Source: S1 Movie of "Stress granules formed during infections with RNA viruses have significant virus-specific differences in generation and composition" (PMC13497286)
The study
The authors infect mouse fibroblasts with one of two RNA viruses, mouse hepatitis virus (MHV, a coronavirus) or Semliki Forest virus (SFV, an alphavirus), and study stress granules, which are condensates of stalled mRNA and protein in the cytoplasm, using microscopy and proximity-labelling proteomics.

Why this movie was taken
To follow stress granules in living cells over infection. The 17Cl1 cells stably express G3BP1-APEX2-GFP (green), a fusion of the stress granule marker G3BP1, a labelling enzyme and GFP. Panels: MHV top left, SFV top right, mock (uninfected) bottom left; bottom right holds only the marker label. Viruses were added at a multiplicity of infection of 10. MHV samples also received HR2 peptide, which prevents cells fusing into syncytia. Widefield fluorescence, 40x objective, one image every 10 min; the printed clock runs from 2 to 24 hours post infection (hpi). Scale bar 20 µm.

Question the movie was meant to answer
How is the G3BP1 fusion protein distributed in cells over time in each of the three conditions, and do granules form?

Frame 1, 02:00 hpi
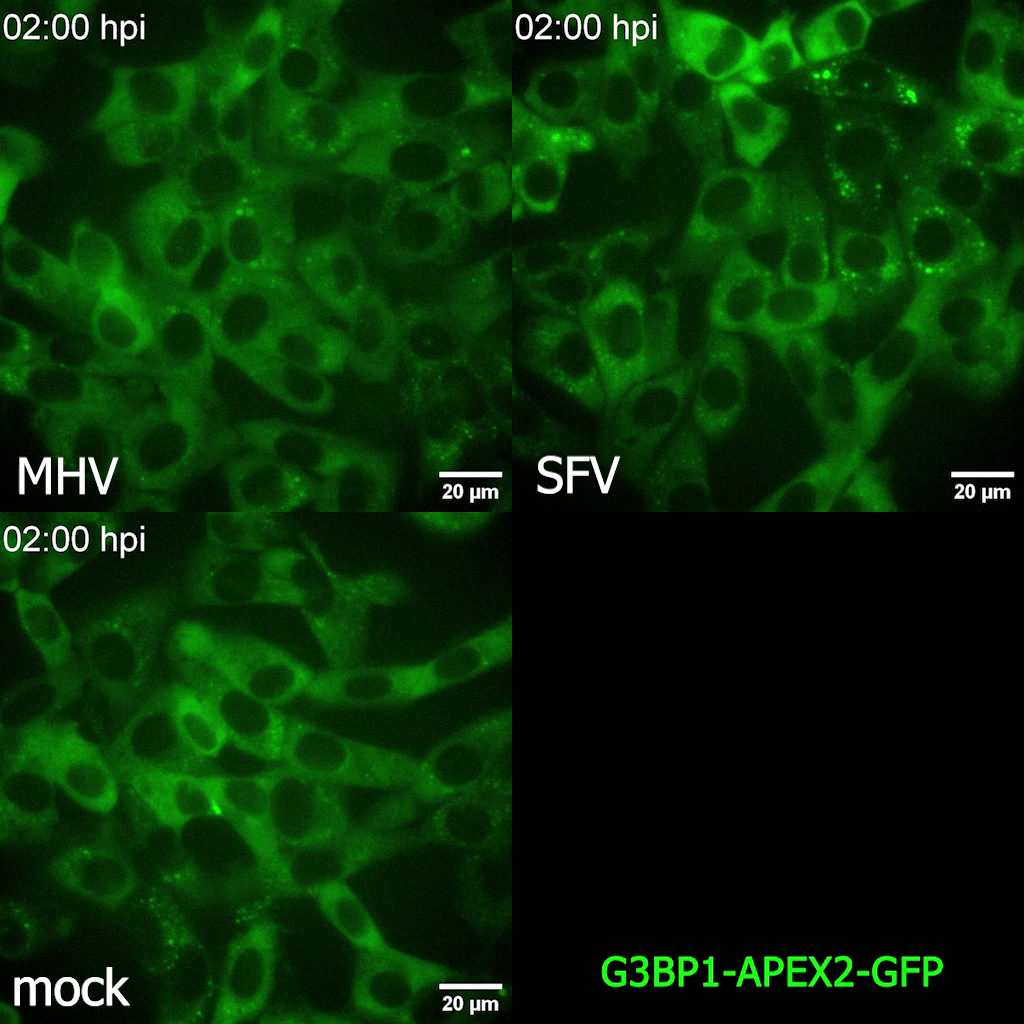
These mouse fibroblasts carry G3BP1, an RNA-binding protein that reports on the fate of mRNA. While translation runs, ribosomes occupy mRNA and G3BP1 stays dispersed in the cytosol. When initiation stalls, for instance after double-stranded RNA activates PKR and eIF2α is phosphorylated, exposed mRNA lets G3BP1 condense into stress granules. Viruses replicating in the cytoplasm can trigger that response and often counter it; in other work, alphavirus nsP3 captures G3BP directly. The experiment asks which course each virus imposes.

At 2 hpi most cells in all three conditions look unstressed: the fusion protein fills the cytoplasm evenly and is excluded from the nuclei, which appear as dark ovals. Expression varies between neighbours, as expected in a stable line.

Some cells already hold puncta. They are brightest and most numerous in a subset of SFV-exposed cells, where they lie in the cytoplasm, often around the nucleus; those could be early stress granules or G3BP1 gathered by newly made nsP3. MHV cells have only scattered, mostly faint spots. Mock cells also contain fine puncta, notably in a few dim cells, so some spots need no virus and may be fusion-protein aggregates or autofluorescent lysosomes. A single frame cannot separate these; growth or dissolution over time will help.

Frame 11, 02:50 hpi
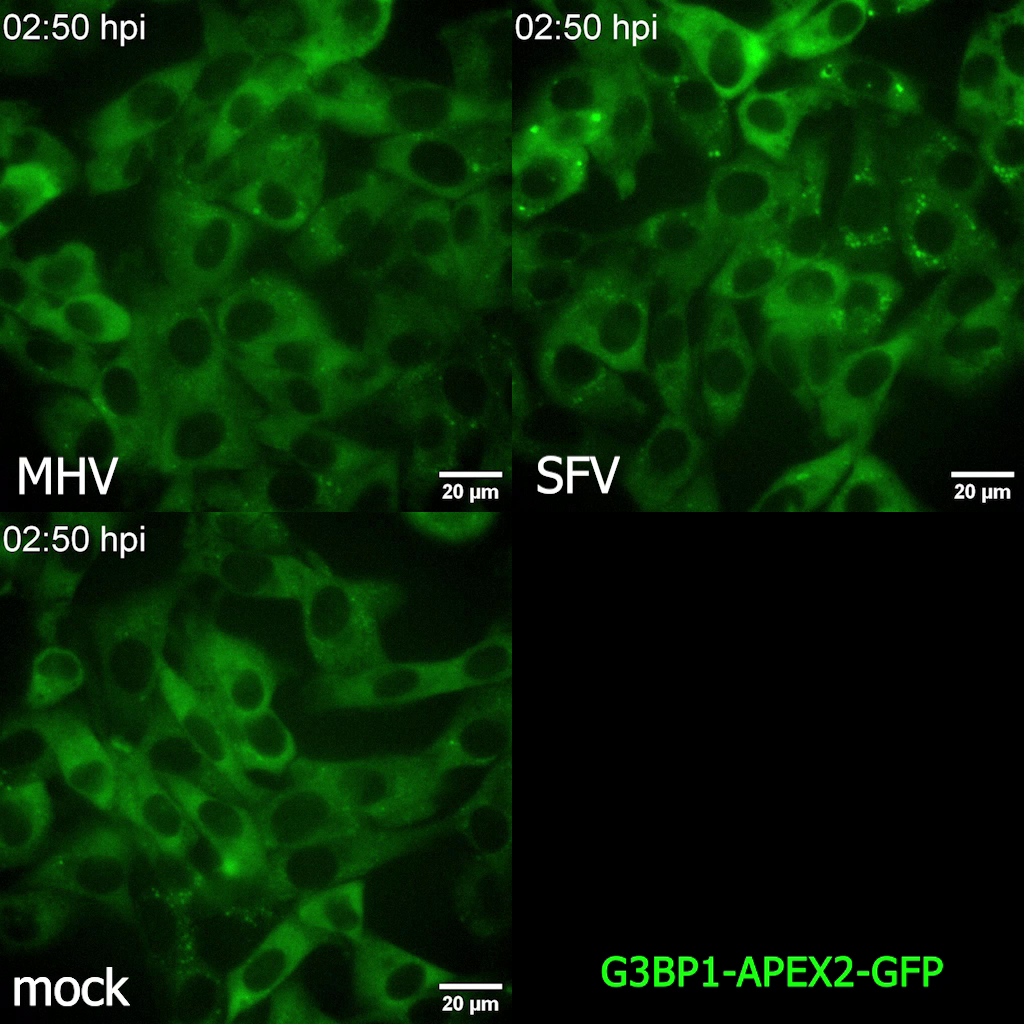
Translation probably continues in most cells of all three conditions, because G3BP1 stays dispersed in the cytosol and out of the nuclei, with no wave of granule assembly over these 50 minutes. The fibroblasts keep crawling and changing shape, in the mock culture too, so most of the rearrangement is ordinary motility.

In the SFV culture, puncta persist largely in the same subset of cells, shifting within the cytoplasm and around the nuclei without clearly growing or spreading to most neighbours. At a multiplicity of 10, nearly all cells should have received virus, so a response to SFV would be expected to recruit more of them as replication proceeds. This stasis makes me less confident that these early puncta are virus-induced; they may have existed beforehand, though cells can also differ in infection timing.

A dim mock cell likewise keeps its fine puncta, which supports a virus-independent source for some spots. MHV-exposed cells show only sparse, faint puncta, so neither a visible stress response nor its suppression can be inferred yet.

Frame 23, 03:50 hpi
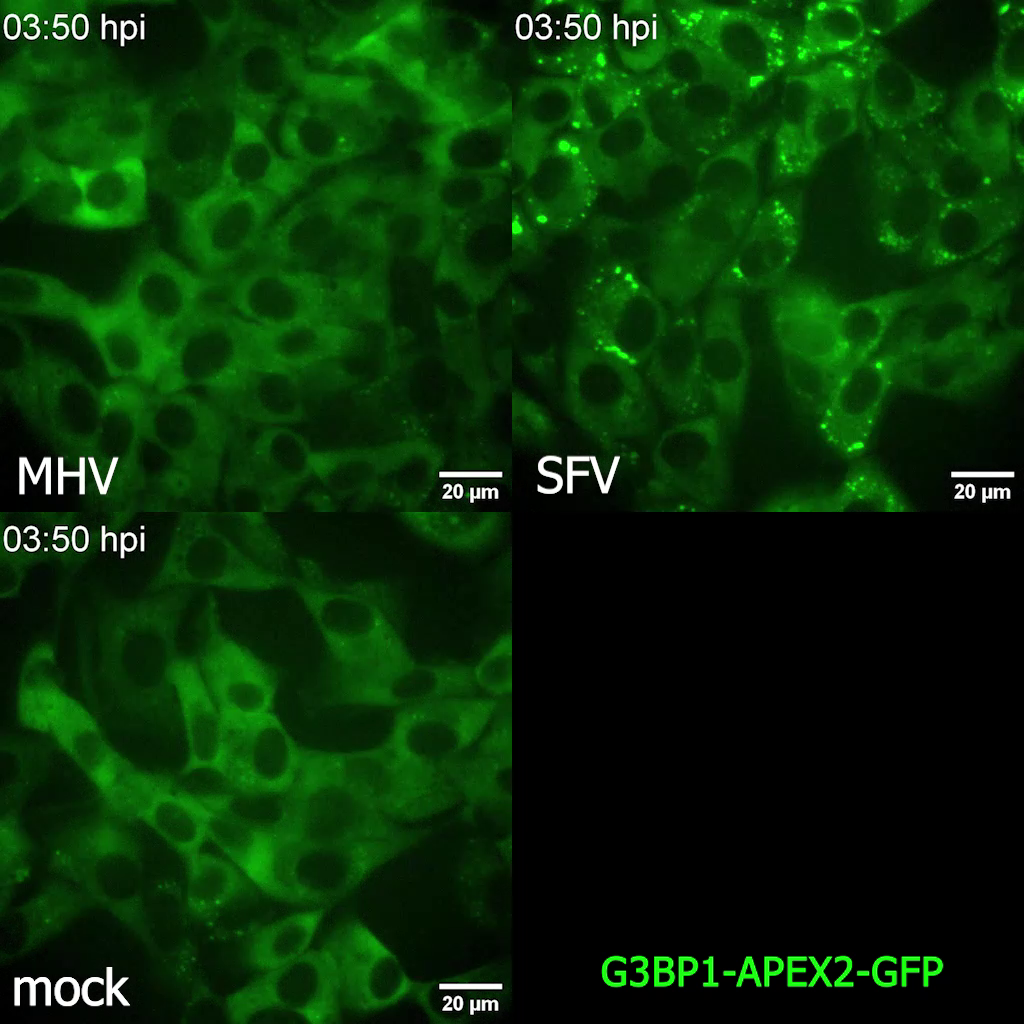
SFV-infected cells are now condensing G3BP1 into granules, one cell after another. From about 03:10 to 03:20, cells that had been nearly diffuse fill with bright puncta. One in the lower part of the field goes from largely smooth cytoplasm to many granules within a single 10-minute step, just before 03:50. By then many cells hold granules, some of them large, while neighbours remain diffuse, so each cell probably crosses a threshold when its own replication has gone far enough. Because this wave is absent from mock cells, it corrects my earlier doubt about a virus-induced response, although some of the first puncta may still be unrelated.

Such abrupt onset fits PKR sensing double-stranded RNA and blocking initiation, which releases mRNA for G3BP1 to condense on. Capture by nsP3 could also contribute, and this marker alone cannot separate the two.

MHV-exposed cells keep G3BP1 dispersed, with only sparse spots, and their changes are mainly crawling, as in the mock culture.

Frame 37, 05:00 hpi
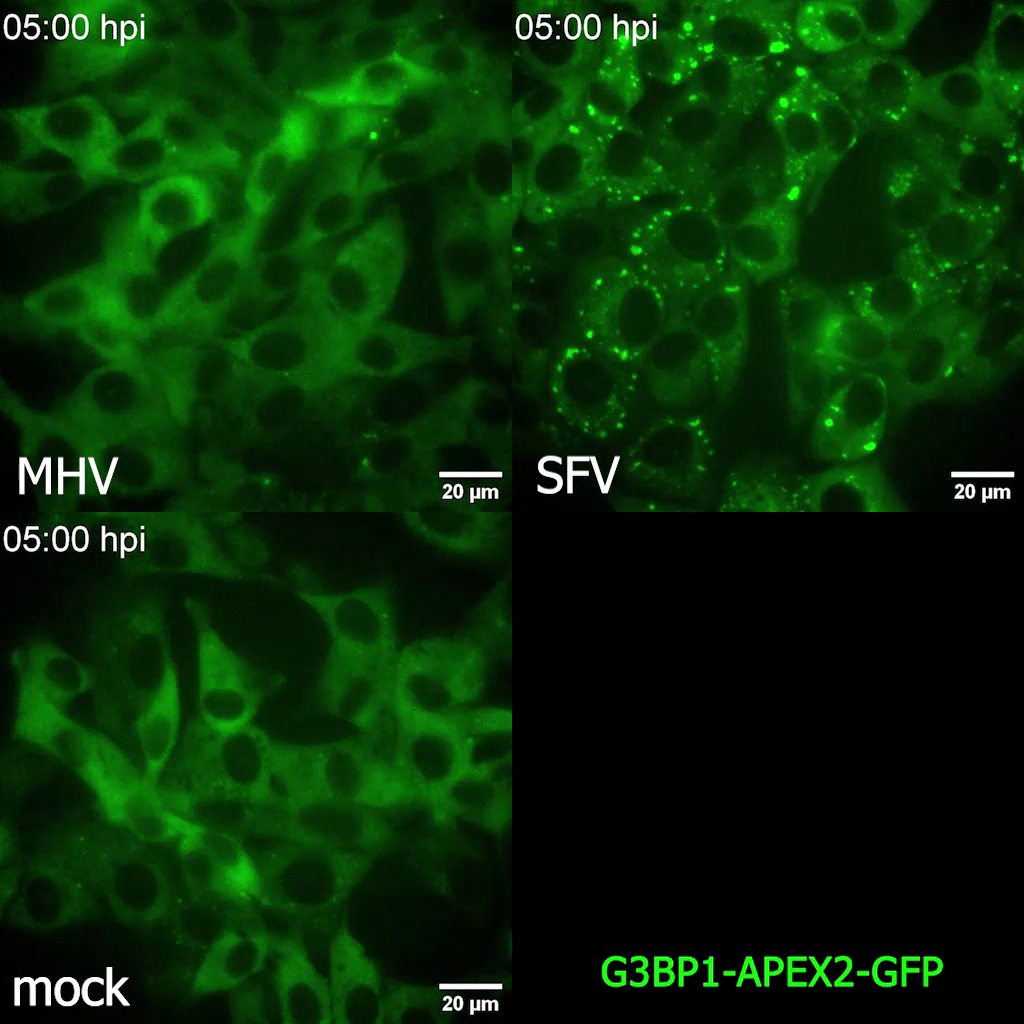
The SFV-infected population is still being drawn into the granule response, so that by 05:00 most cells hold condensed G3BP1. Some late starters switch quickly: a cell at the lower edge of the field that was almost smooth at 03:50 carries granules by 04:00, and its neighbour ends up with a ring of them around its nucleus. This staggered entry supports a threshold set by each cell's own replication.

Cells that responded earlier are remodelling. The one that filled with many small granules just before 03:50 now has fewer, larger ones, with G3BP1 still dispersed between them. Fusion of liquid-like condensates would explain this, as would growth of some while others dissolve; 10-minute steps cannot tell these apart. Some other cells look less granular than before, so disassembly may be starting, but movement and focus could mislead.

MHV cells crawl and crowd together yet keep G3BP1 dispersed apart from isolated spots, much like mock. At this stage, MHV either avoids triggering condensation or blocks it.

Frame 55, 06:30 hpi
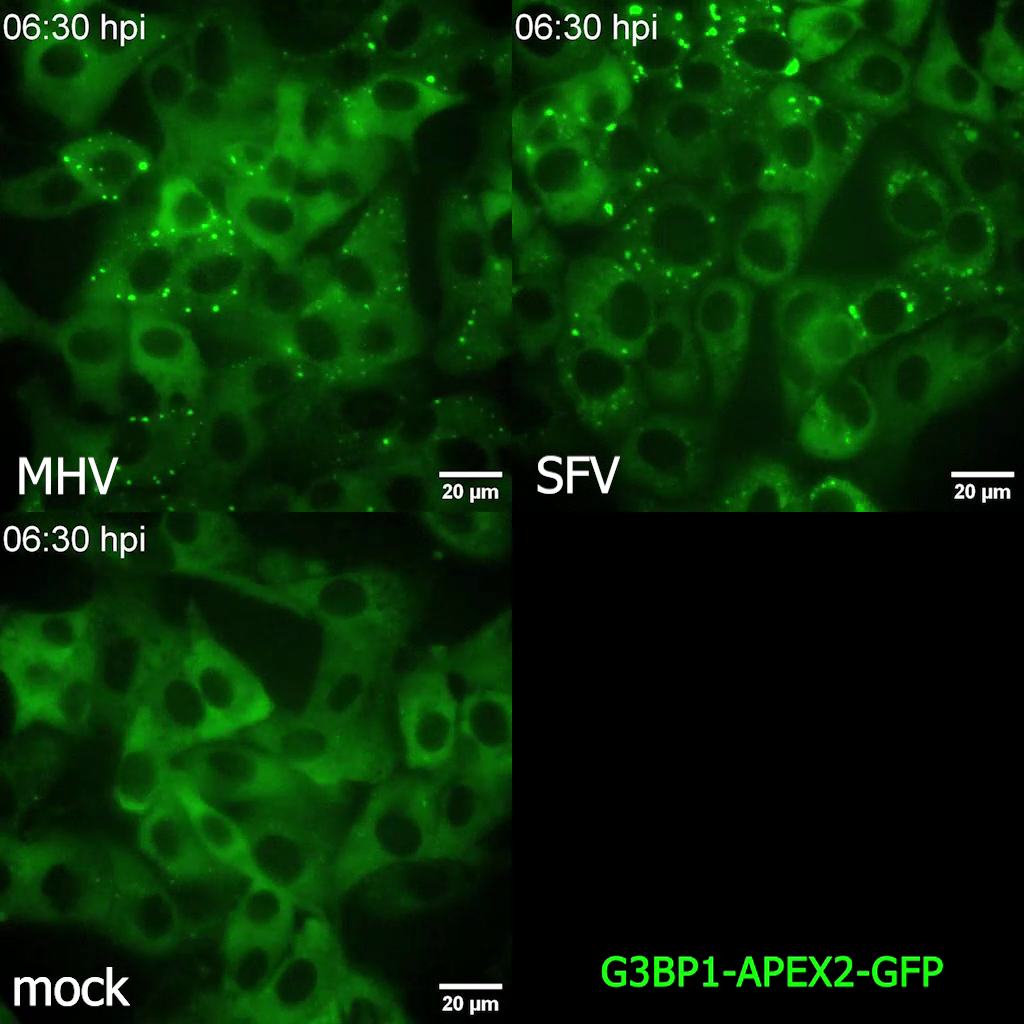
MHV-infected cells now enter the granule response, about two hours after the SFV wave began. G3BP1 puncta appear beside one nucleus by 05:10 and in a cell at the upper left by 05:30. By 06:00 to 06:30 they are spread through that cell and many others, roughly tripling the field's count to about 100, while some neighbours stay diffuse. Mock cells remain smooth, so virus is the likely trigger. The dispersed state at 05:00 was therefore a delay, not lasting avoidance or block. Coronaviruses copy their RNA within double-membrane vesicles and limit double-stranded RNA with nsp15 (PMC11975131), which may postpone stalled initiation. In other work a related betacoronavirus also raises granules late, with PERK as well as PKR acting on eIF2α (PMC8754228), so the sensor here is open.

SFV cells are moving the opposite way, and their granule count falls by about a third. Several, including the cell with the granule ring at the lower edge, lose most of their granules and regain dispersed G3BP1; others keep large ones. In other work, nsP3 dissolves stress granules by sequestering G3BP (PMC4450067). The fine perinuclear puncta in a few cells could be such complexes, but this marker cannot show it. SFV cells also crawl less: images 30 minutes apart resemble each other far more than in the mock culture, an early sign of cytopathic damage or lost motility.

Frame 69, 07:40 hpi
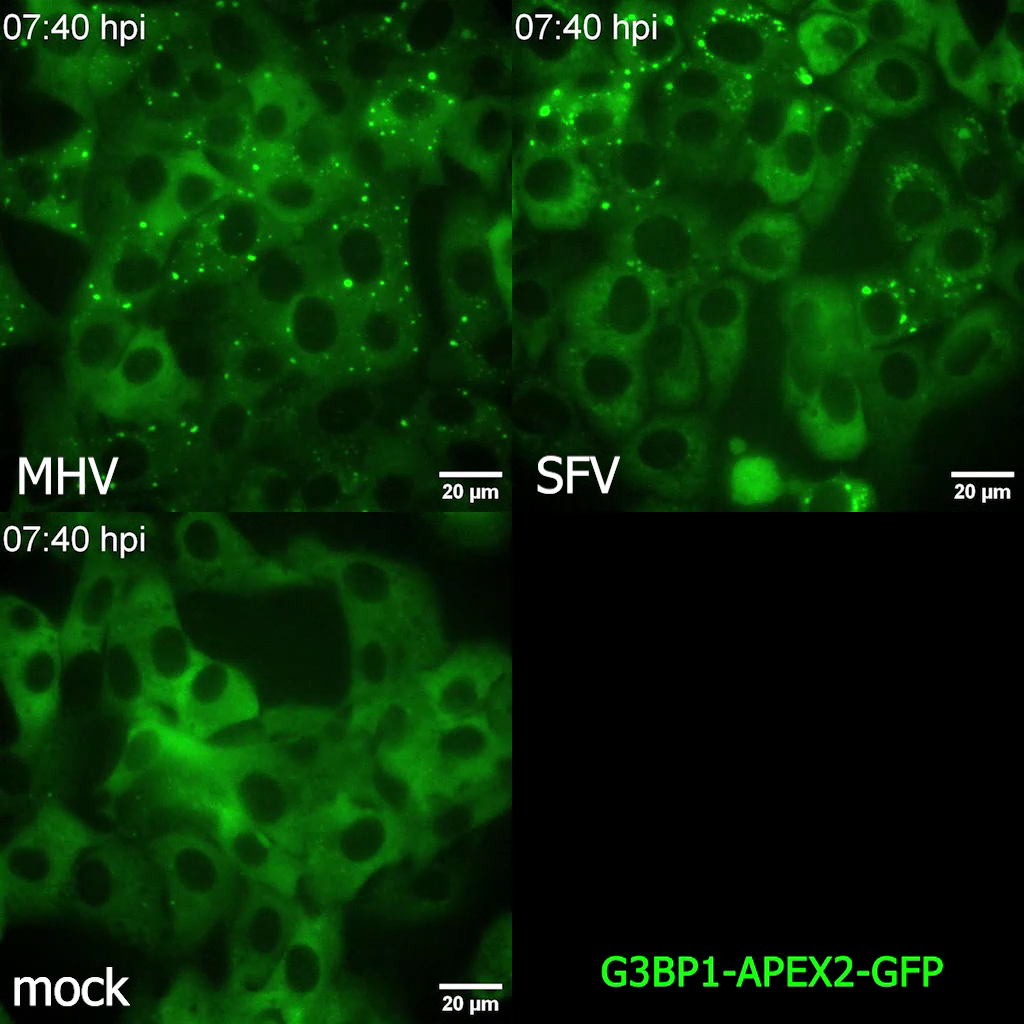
MHV-infected cells are holding their stress granules and still adding to the response, which suggests that initiation remains stalled. By 07:40 small, separate G3BP1 granules are scattered through the cytoplasm of most cells, and a cluster has built up beside a nucleus near the upper right. A strongly expressing cell at the lower left stays smooth although its neighbours hold granules, so entry is not universal; it may be uninfected. I see no collective dissolution, so MHV does not yet seem to disperse granules once formed.

In SFV-infected cells the response now splits. Cells in the lower and central part of the culture lose most remaining granules and regain nearly smooth cytoplasm, while several at the top and right keep large ones, so the field's total has stopped falling since about 06:40. Fine perinuclear puncta persist in two neighbouring cells; stable nsP3–G3BP complexes could explain that, though not exclusively. Dispersed G3BP1 here therefore need not mean restored host translation.

At the lower edge, one SFV-infected cell rounds up from about 06:50, with a lobed outline before becoming compact. This is probably blebbing and early death, but mitotic rounding is possible.

Mock cells crawl and overlap without assembling granules.

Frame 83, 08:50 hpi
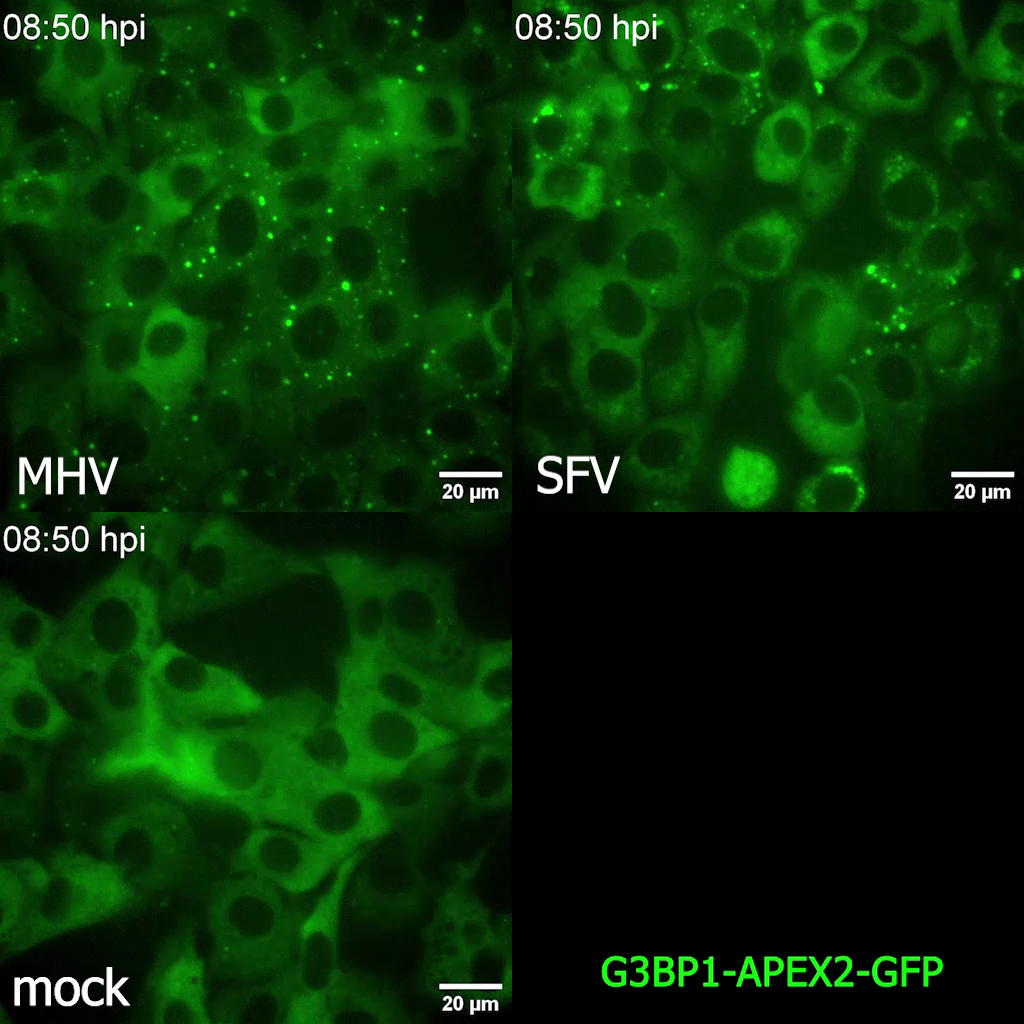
MHV-infected cells have probably reached a plateau: small G3BP1 granules remain scattered through many cells at a nearly constant number, so initiation is likely still stalled there, but I see no new wave of assembly. Individual cells may be leaving the response. The cluster beside the upper-right nucleus thins after about 08:10, and by 08:50 smooth, brighter cytoplasm occupies that area, although crawling cells make its identity uncertain. The bright cell at the lower left never joins in, which a lack of infection would explain.

SFV-infected cells shrink their large granules, now also among the slow cells at the top, while a few hold or enlarge theirs and the field's total stays level. Fine puncta still surround the nuclei of the two neighbouring cells, and several others have finely speckled rather than smooth cytoplasm. Small, durable nsP3–G3BP assemblies replacing stress granules would fit, but need an nsP3 label.

The rounded SFV-infected cell has stayed compact for about two hours without dividing, which favours early death over mitosis.

Mock cells reshape the gap between them by crawling but form no comparable granules, so motility and imaging alone do not cause condensation.

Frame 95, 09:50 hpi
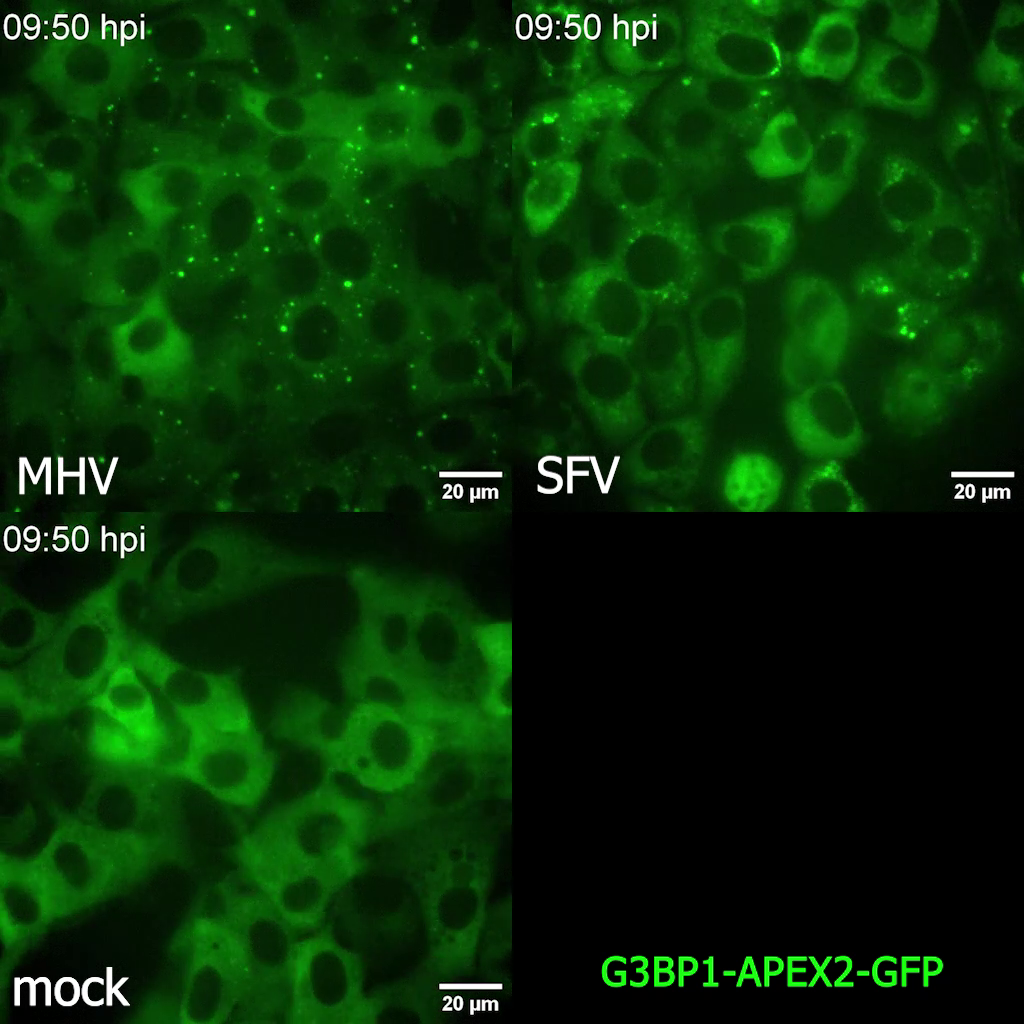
SFV-infected cells are now gathering G3BP1 into a second, finer kind of assembly rather than simply returning it to the cytosol. In the left-central part of the culture, two neighbours that were nearly smooth at 08:50 have small puncta around their nuclei or near their edges by 09:50. The cell at the lower edge breaks its coarse perinuclear arc into a cluster and string of small dots, and only a few cells keep large clumps. Small nsP3–G3BP complexes, accumulating as viral protein builds up, are the likely explanation; renewed small stress granules could look similar.

The rounded SFV-infected cell develops dark, G3BP1-free cavities while staying compact, which strengthens the case for degeneration over mitosis. A second, toward the lower right, contracts between 09:40 and 09:50.

MHV-infected cells begin to leave the plateau. Separate granules persist, especially in the centre, but their number has dropped by about a fifth since 08:40 and the larger ones are fewer, so disassembly is probably starting to outpace assembly. These cells also crawl less than earlier and less than the mock cells, which suggests that infection is slowing their motility.

Mock cells retract and pile over one another, concentrating their fluorescence by thickness while G3BP1 stays smooth.

